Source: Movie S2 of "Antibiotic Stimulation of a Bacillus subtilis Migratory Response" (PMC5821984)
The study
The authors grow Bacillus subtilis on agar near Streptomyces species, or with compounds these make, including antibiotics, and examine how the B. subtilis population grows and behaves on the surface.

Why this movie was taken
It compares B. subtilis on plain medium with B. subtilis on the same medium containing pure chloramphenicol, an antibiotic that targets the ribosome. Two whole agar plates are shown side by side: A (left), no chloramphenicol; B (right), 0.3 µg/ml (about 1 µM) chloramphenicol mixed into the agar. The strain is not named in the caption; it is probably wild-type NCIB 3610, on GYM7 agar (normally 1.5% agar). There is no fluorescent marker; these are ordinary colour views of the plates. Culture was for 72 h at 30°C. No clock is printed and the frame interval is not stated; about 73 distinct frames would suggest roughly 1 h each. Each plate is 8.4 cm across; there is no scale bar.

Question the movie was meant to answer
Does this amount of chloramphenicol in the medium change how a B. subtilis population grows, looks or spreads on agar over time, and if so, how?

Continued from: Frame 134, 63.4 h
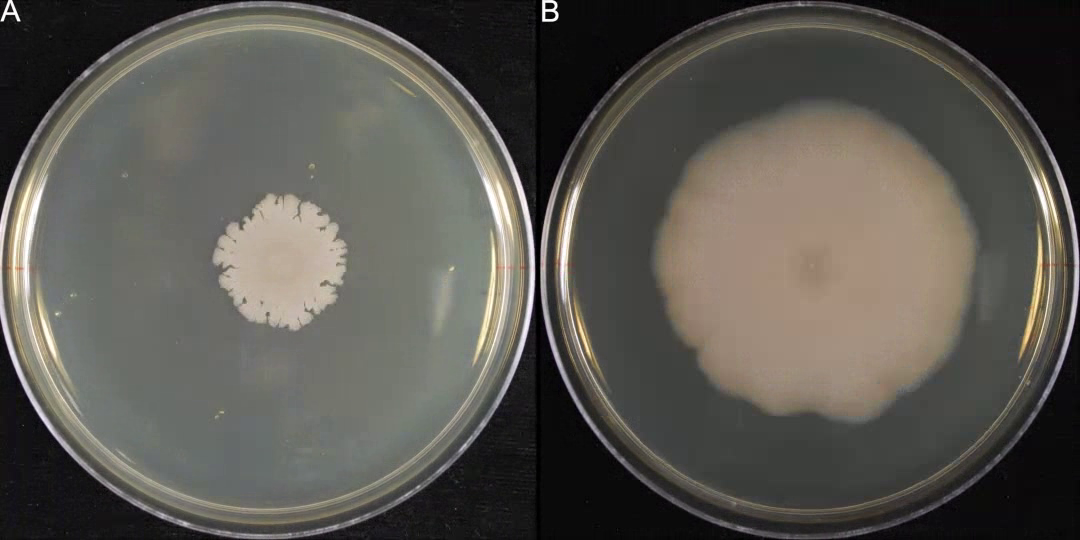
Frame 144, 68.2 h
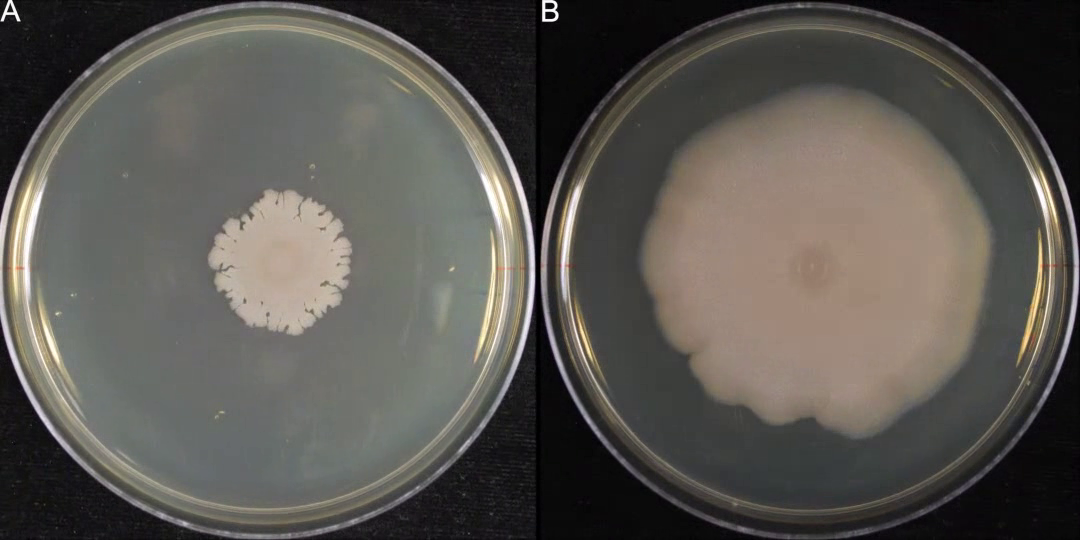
The chloramphenicol-treated population spreads steadily with no sign of stalling overall, widening from about 50.5 to 55 mm while the untreated one goes from about 21 to 22.7 mm. This time both advance gradually, without a jump. If the labels hold, the edges move about 0.4 and 0.15 mm/h, near the corrected speeds, and the treated cells still cover about six times the area.

The treated front is now within about 10 mm of the dish wall but keeps its thin fringe, so nutrients and wetting ahead of it are apparently still sufficient. Along the notched side, cells at the two main notches advance only about 1.1–1.4 mm while the rest of the rim gains about 2.4 mm, so the clefts deepen. Wetting may be poorer there, or the cells may hold together more strongly. The front is cohesive enough to keep these gaps. Its old centre looks darker and ringed, fitting aged or sporulating cells, though changing light and compression make this uncertain.

On the untreated plate, neighbouring lobes now meet outside several clefts: enclosed or nearly enclosed gaps roughly double, to about ten. Lateral growth at the lobe tips is probably sealing the deeper gaps from the outside.

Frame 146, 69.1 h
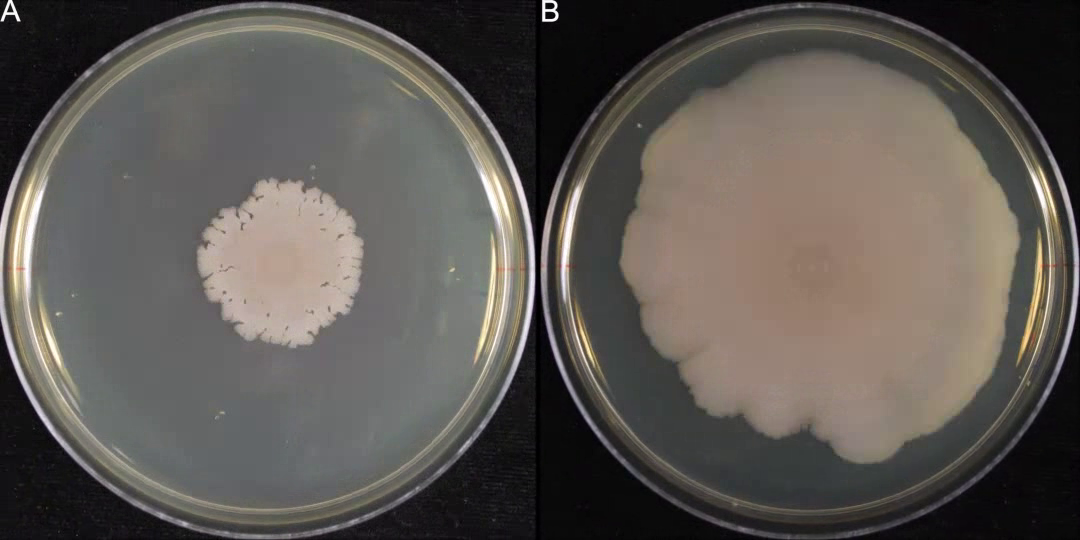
Both populations keep expanding, but the chloramphenicol-treated front is changing character. The colonies hold still until 68.7 h, then in one step the treated one widens from about 55 to 63.5 mm and the untreated from about 22.7 to 26.3 mm, best read as missing time (roughly 10–12 h at the recent apparent speeds), since the companion movie also jumps here. Treated cells still cover about six times the area, yet the edge-advance ratio falls to about 2.3 to 1.

That average hides two behaviours. Along the notched side, more than a quarter of the rim, cells gained only about 2.4 mm, little more than the untreated edge's 1.8 mm, so the drug's spreading advantage has almost gone there. Elsewhere the front gained about 5 mm. The rim is now scalloped almost all round, and its edge has sharpened to about half its former width except along one arc opposite the notches. Sliding is probably giving way partly to lobed, growth-limited expansion as agar dries, nutrients fall or the drug declines, though lighting also changed.

Untreated lobes continue to grow together: many clefts have shortened or are left behind as small holes inside the colony.

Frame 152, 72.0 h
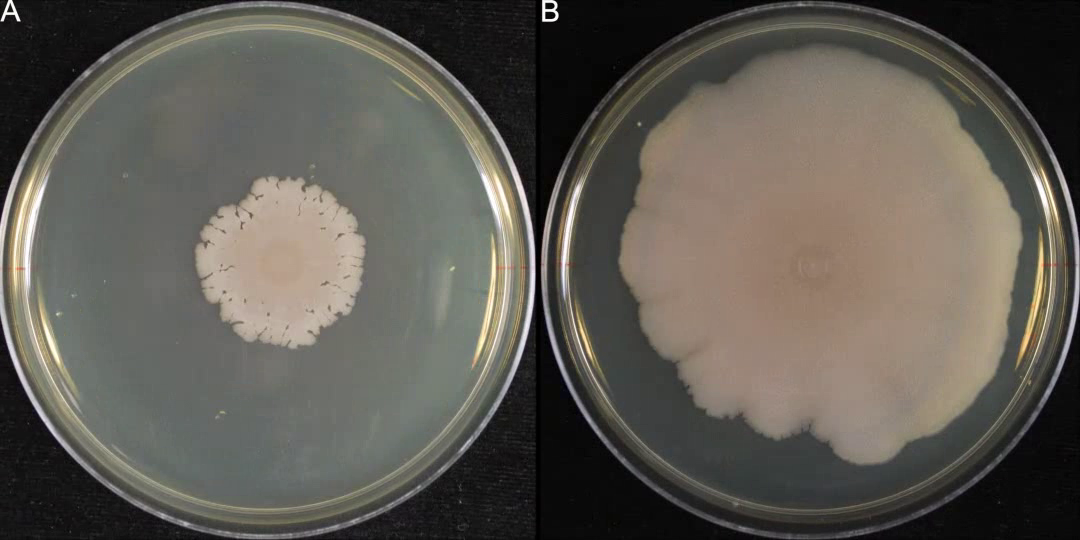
The chloramphenicol-treated front is running down over most of its rim by the end. Only two new images arrive, and in them the treated colony widens from about 63.5 to 64.5 mm and the untreated from about 26.3 to 27 mm. The treated edge therefore gains about 0.4 mm and the untreated about 0.3 mm, close to the measurement limit. Per image, the treated edge advances about a quarter as far as in its last gradual stretch and the untreated edge a little over half as far, so the treated front has slowed more. One softer-edged arc opposite the deep notches still gains about 0.7 mm; cells there probably still slide over wetted agar. The notched sector gains only 0.1–0.2 mm, where drying, nutrient depletion or drug loss may hold cells back.

The treated cells still cover nearly six times the area. Over the whole movie, the drug delayed early growth but then shifted the community to faster, collective spreading. In other work on *B. subtilis*, sliding needs surfactin, exopolysaccharide and BslA but not flagella (PMC10983992), which favours coordinated sliding over simple loss of matrix. Mutants would be needed to test this here.

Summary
Surface-grown *B. subtilis* can stay as a cohesive colony or spread as a collective. Here both populations grew from equally wide central spots. Untreated cells became dense by about 3–5 h and chloramphenicol-treated cells by about 7.6 h, as expected if partial ribosome inhibition slows protein synthesis. Until 18 h both expanded as compact colonies. The treated front then accelerated, overtook at about 23–24 h, and advanced as a thin, feathery fringe that filled in behind. The untreated community crept outward in lobes separated by clefts, many of which were later sealed into small holes as lobes met. By 72 h the treated colony was about 64 mm across and the untreated about 27 mm, though the treated rim had become scalloped and mostly slowed. Sudden steps at about 50, 57, 63 and 69 h reflect missing time, since the companion movie jumps at the same points. The labels therefore probably overstate early times, and speeds from them are probably too low by about 1.5-fold or a little more. The treated cells probably slid collectively, on surfactin and with matrix components, but neither those molecules nor flagella were visible.

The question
Yes: this dose first delays *B. subtilis* growth by roughly 2–3 h on the label clock, then makes the population spread much faster and in a different form. The frames at 37.7, 50.5 and 63.4 h show a broad, mostly even disc with a thin margin on drug, beside a compact, notched colony without it. At 72.0 h the treated colony covers nearly six times the area. The movie answers clearly whether growth, appearance and spread differ between these two plates, but only partly how. It shows one plate per condition and cannot distinguish sliding from other motility or identify the regulation. Later work with 1 µM chloramphenicol calls this spreading sliding motility and reports it with other translation inhibitors. Cells moved to drug-free agar stopped expanding, so the response was not a fixed mutation (PMC10983992).

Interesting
1. The treated cells switch late, after hours of compact growth (about 15–24 h by the labels). Spreading may need a threshold of cell density or secreted surfactant, or slow regulatory adaptation; in later work gene expression differed between 6 h, before expansion was visible, and 24 h (PMC10983992). The delay is clear; its cause is a guess. Vary inoculum density, follow surfactin and matrix reporters, and test *srfAA*, *eps*, *bslA* and *hag* mutants.

2. Notches in the treated front persist at fixed places and deepen (57.7–72.0 h), and by 69 h the whole notched side advances little faster than the untreated edge. Cells there may have poorer wetting, or a less mobile lineage may have arisen. The persistence is fairly certain, the cause is not. Restreak cells from notches and lobes onto fresh drug plates: a heritable difference would breed true.

3. The treated front loses most of its advantage late, except along one arc that keeps a soft edge. Drying, starvation, drug loss or nearness to the wall could explain this; confidence is moderate because of the time gaps and because only two new images follow the last one. Use larger, humidified plates with regular timestamps, measure residual chloramphenicol, and move edge cells to fresh agar with and without drug.

